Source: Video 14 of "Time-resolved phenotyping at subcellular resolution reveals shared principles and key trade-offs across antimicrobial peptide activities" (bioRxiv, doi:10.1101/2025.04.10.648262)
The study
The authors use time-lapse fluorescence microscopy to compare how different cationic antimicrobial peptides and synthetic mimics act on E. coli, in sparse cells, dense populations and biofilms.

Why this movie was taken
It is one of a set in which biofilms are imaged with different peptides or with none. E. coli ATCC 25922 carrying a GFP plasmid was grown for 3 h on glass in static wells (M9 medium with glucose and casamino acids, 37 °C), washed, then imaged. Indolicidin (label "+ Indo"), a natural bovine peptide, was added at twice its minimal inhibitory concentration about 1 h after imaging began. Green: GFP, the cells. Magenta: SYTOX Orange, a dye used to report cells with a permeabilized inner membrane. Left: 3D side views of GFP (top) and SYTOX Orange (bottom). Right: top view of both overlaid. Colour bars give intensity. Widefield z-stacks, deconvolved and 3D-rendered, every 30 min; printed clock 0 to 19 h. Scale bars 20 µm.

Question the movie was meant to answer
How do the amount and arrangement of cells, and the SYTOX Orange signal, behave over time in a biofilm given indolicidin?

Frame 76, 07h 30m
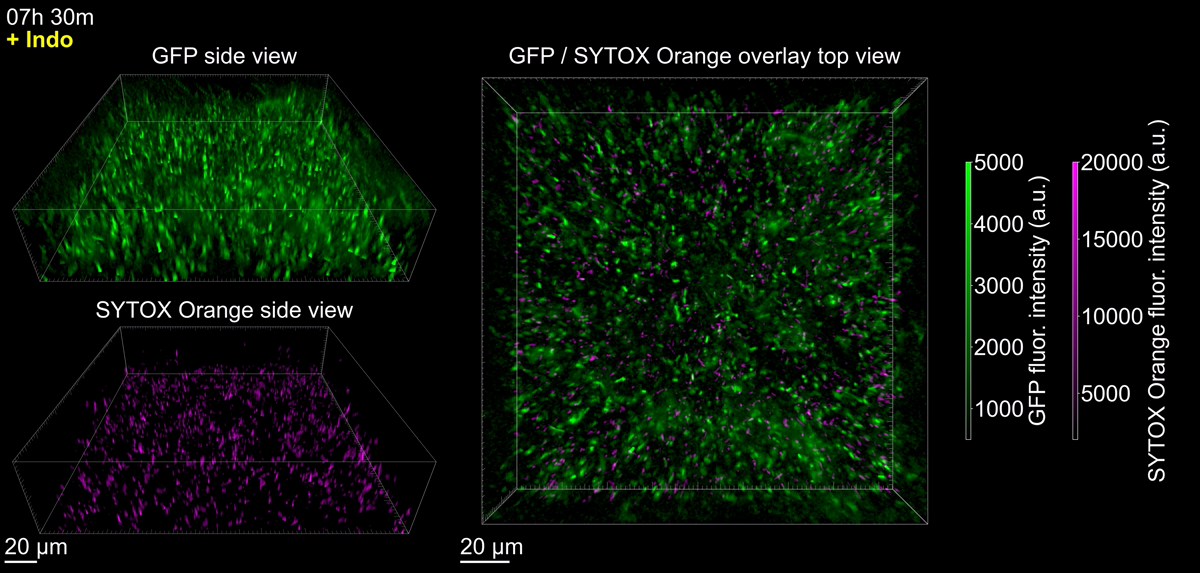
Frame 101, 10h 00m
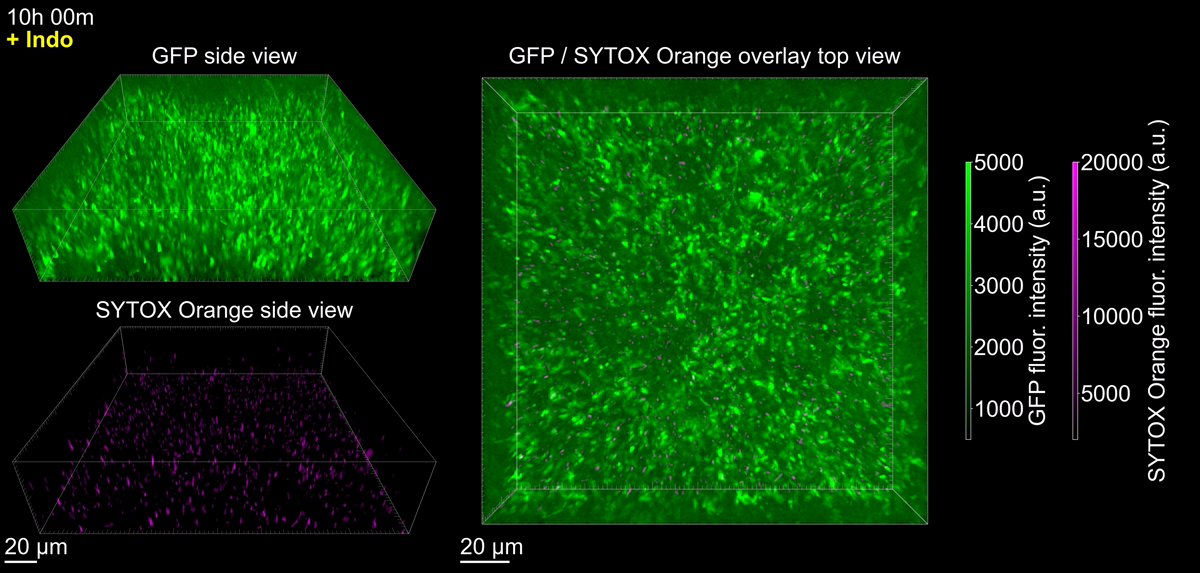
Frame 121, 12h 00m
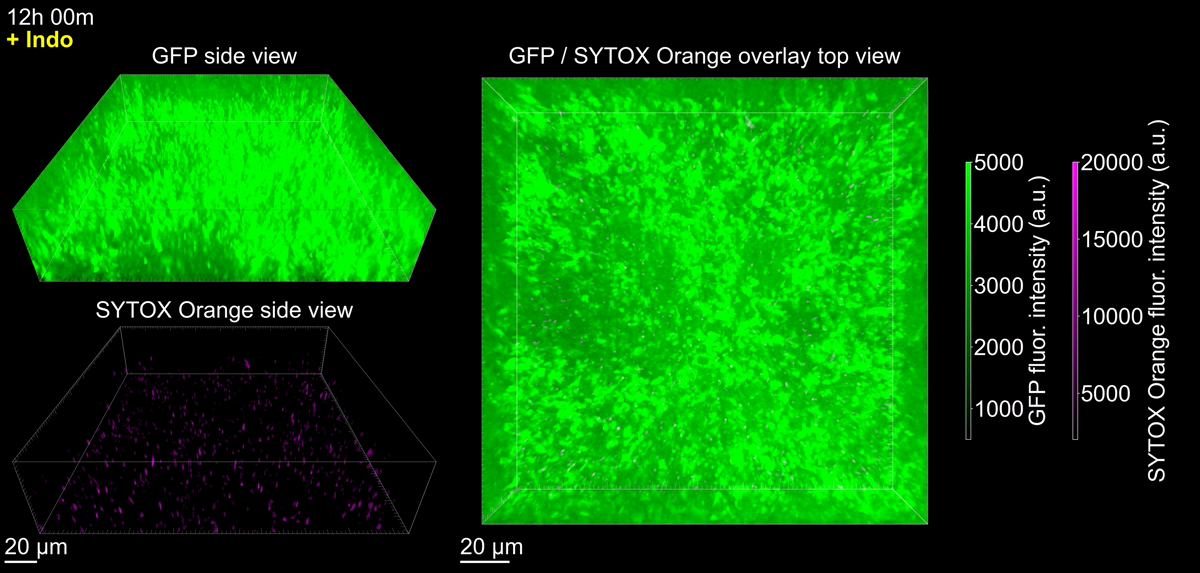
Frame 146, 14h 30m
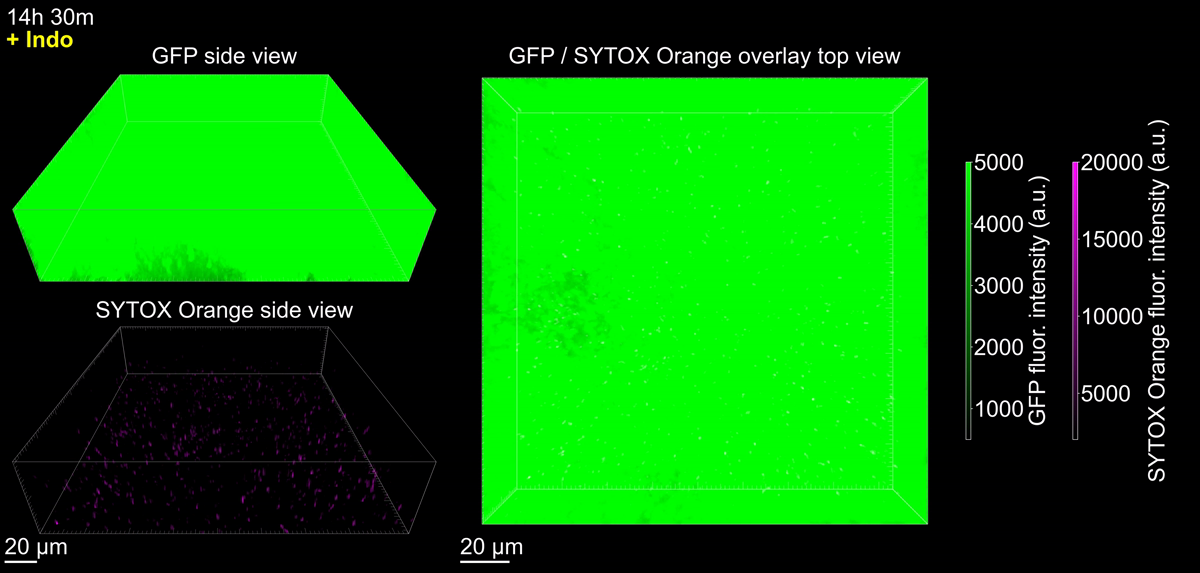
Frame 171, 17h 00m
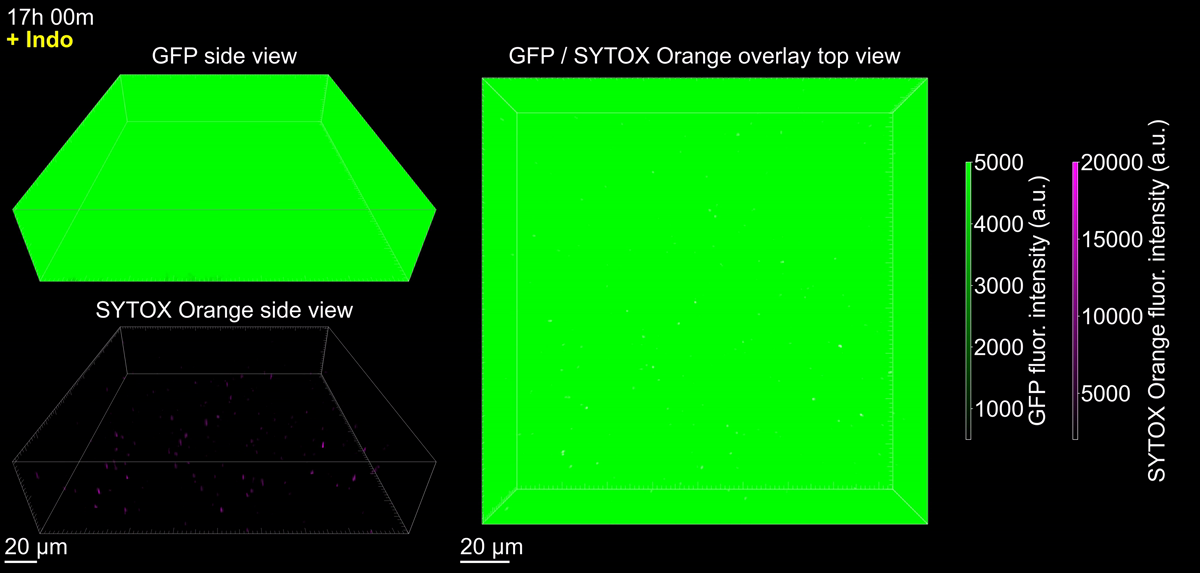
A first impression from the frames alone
The early clumps reappear about ten hours later as a negative GFP imprint. Seen: the low-GFP areas at 13-14.5 h repeat the layout of the 1-3 h clumps, including the large clump, a diagonal chain and a small satellite. They shrink in place, and the largest closes last. In the side view the front-edge patch sits at the glass with saturated GFP above it. Known: GFP needs oxygen to mature, and dense material scatters light. Inference: old clump material may persist on the glass, dark in both channels, and either exclude new cells, lack oxygen, or cast an optical shadow in a microscope that probably illuminates and collects through the glass. The earlier notes did not consider the shadow. The notes report the same match without peptide, so killing is not required.

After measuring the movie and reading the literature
Old biofilm clumps reappear as dim GFP patches
In five of five overgrowing E. coli biofilm movies, with or without a peptide, places where bacterial clumps sat early stay dimmer than their surroundings when the glowing crowd later fills in; remains of the clumps may be the cause, but that is untested.

What was not tested comes first: no raw z-slices, membrane stain, oxygen-independent label or beads were available, so the cause below is an inference from rendered movies.

The pattern itself is seen. In the indolicidin well the 1-3 h GFP map and the 12.5-13.5 h map are anticorrelated at r = -0.505; none of 1,966 shifted, rotated or mirrored maps went below -0.283, and the best alignment is zero shift. It recurs in 4 of 4 other overgrowing movies: untreated (-0.725), LL-37 (-0.59), CecA (-0.61) and a second untreated well, more weakly (-0.44 to -0.48 at 7-8 h). Across four of these wells 52 of 58 early clumps end darker than their surroundings; six do not. Maps from different wells do not match. In the one movie opened without overgrowth, Bac7, early clumps simply stay bright. So killing is not required; overgrowth appears to be, on one negative control.

Where is the missing light? Columns over early front-edge clumps are dimmer than their flanks in the lowest third of the imaged depth in 4 of 4 movies, while 24-35 um up there is mostly no deficit. In indolicidin the dark zone starts taller and closes from the top down. A plain shadow in an inverted microscope should continue above the clump, so this argues against it as the main cause. Against my reading, an early indolicidin frame (101) does show a deficit high up, the top-view match in that well prefers an elevated plane, and widefield deconvolution can stretch features axially.

The best-supported explanation, about 60%, is GFP-poor clump remains that newcomers fill slowly. In Video 10 the matrix dye keeps the early layout while GFP there turns negative, and the authors state that dispersing cells leave matrix intact. Yet GFP and same-time dye are only weakly opposed (-0.2 to -0.3), and no dye was used in peptide wells. Living but dim, oxygen-starved cells would also be low-lying and remain possible (about 20%; PMC6037777).

The paper reports dispersal with lasting matrix, and Figure 6B contains dark front-edge patches, but the passages and figures opened (6, S9) do not describe or quantify the imprint. The nearest published result opened is the matrix shell left after Pseudomonas dispersal (PMC2654510). What remains new is the quantified, repeatable negative imprint, a modest finding and a caution that GFP may not map biomass evenly here. Plane-by-plane inspection of the deposited stacks, with an oxygen-independent label, would decide.

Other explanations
(1) Living clump cells with dim GFP (low oxygen or low expression), about 20%. For: PMC6037777 shows oxygen shortage flattening GFP in E. coli biofilms; clumps look hazy and dim by 2-3 h even untreated. Also predicts a low-lying deficit, so a check does not separate it. Against: the authors report dispersal, and Video 11 is already -0.42 by 4.5 h. Not excluded.
(2) Optical shadow or widefield/deconvolution effect as main cause, about 12%. For: inverted widefield, 40x 0.95 NA air lens, theoretical PSF with index 1; Indo frame 101 and magnification 1.09 as above. Against: a shadow should continue above the clump; in the untreated, CecA and LL-37 wells there is none at 40-60 px, and in LL-37 the sign there is reversed. It may stretch the deficit axially, and out-of-focus haze could hide a weak shadow.
(3) Other, about 8%.
(4) Peptide killing required: rejected, both untreated movies show it.
(5) Chance, drift, fixed illumination: rejected by shifted, rotated and cross-movie nulls.
(6) Saturation alone: cannot give a pattern matched to each well.

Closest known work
Nearest, PMC2654510 (opened): P. aeruginosa microcolonies disperse, leaving cavities, a matrix wall and dead cells. Same: a structure outlasts the cells. Differs: species, and no later overgrowth imaged as a negative.
PMC6037777 (opened): E. coli biofilms; GFP flattens after about 5 h and with position because of oxygen, while FAST tracks biomass. Same: GFP under-reports biofilm biomass. Differs: no dispersal or imprint.
PMC7925071 (opened): curli reduces bead movement in E. coli/Salmonella biofilms; cites RbmA-based invasion resistance in Vibrio. Same: matrix hampers bacterium-sized particles. Differs: beads, no regrowth.
PMC10746223 (abstract only): dispersion leaves voids.
The source preprint itself reports dispersal with persistent matrix. Left as new: the quantified match of a late low-GFP pattern to the early clumps. Not found in 8 searches.

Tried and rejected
SYTOX as a second-channel shadow or dead-cell test: the red channel follows GFP in Video 11 (r up to +0.72), so it looks contaminated and was dropped. Depth from perspective magnification: Indo quadrants disagree (1.03-1.21), only a weak hint. Fixed side-view bands in a check were not placed on clumps in the other movies; replaced by clump-placed columns in a check. My first report gave Video 10 as marginal (-0.30); by 7-8 h it is clear. My first report put shadow at 20%; lowered after a check. Colour-bar calibration to linear GFP failed.

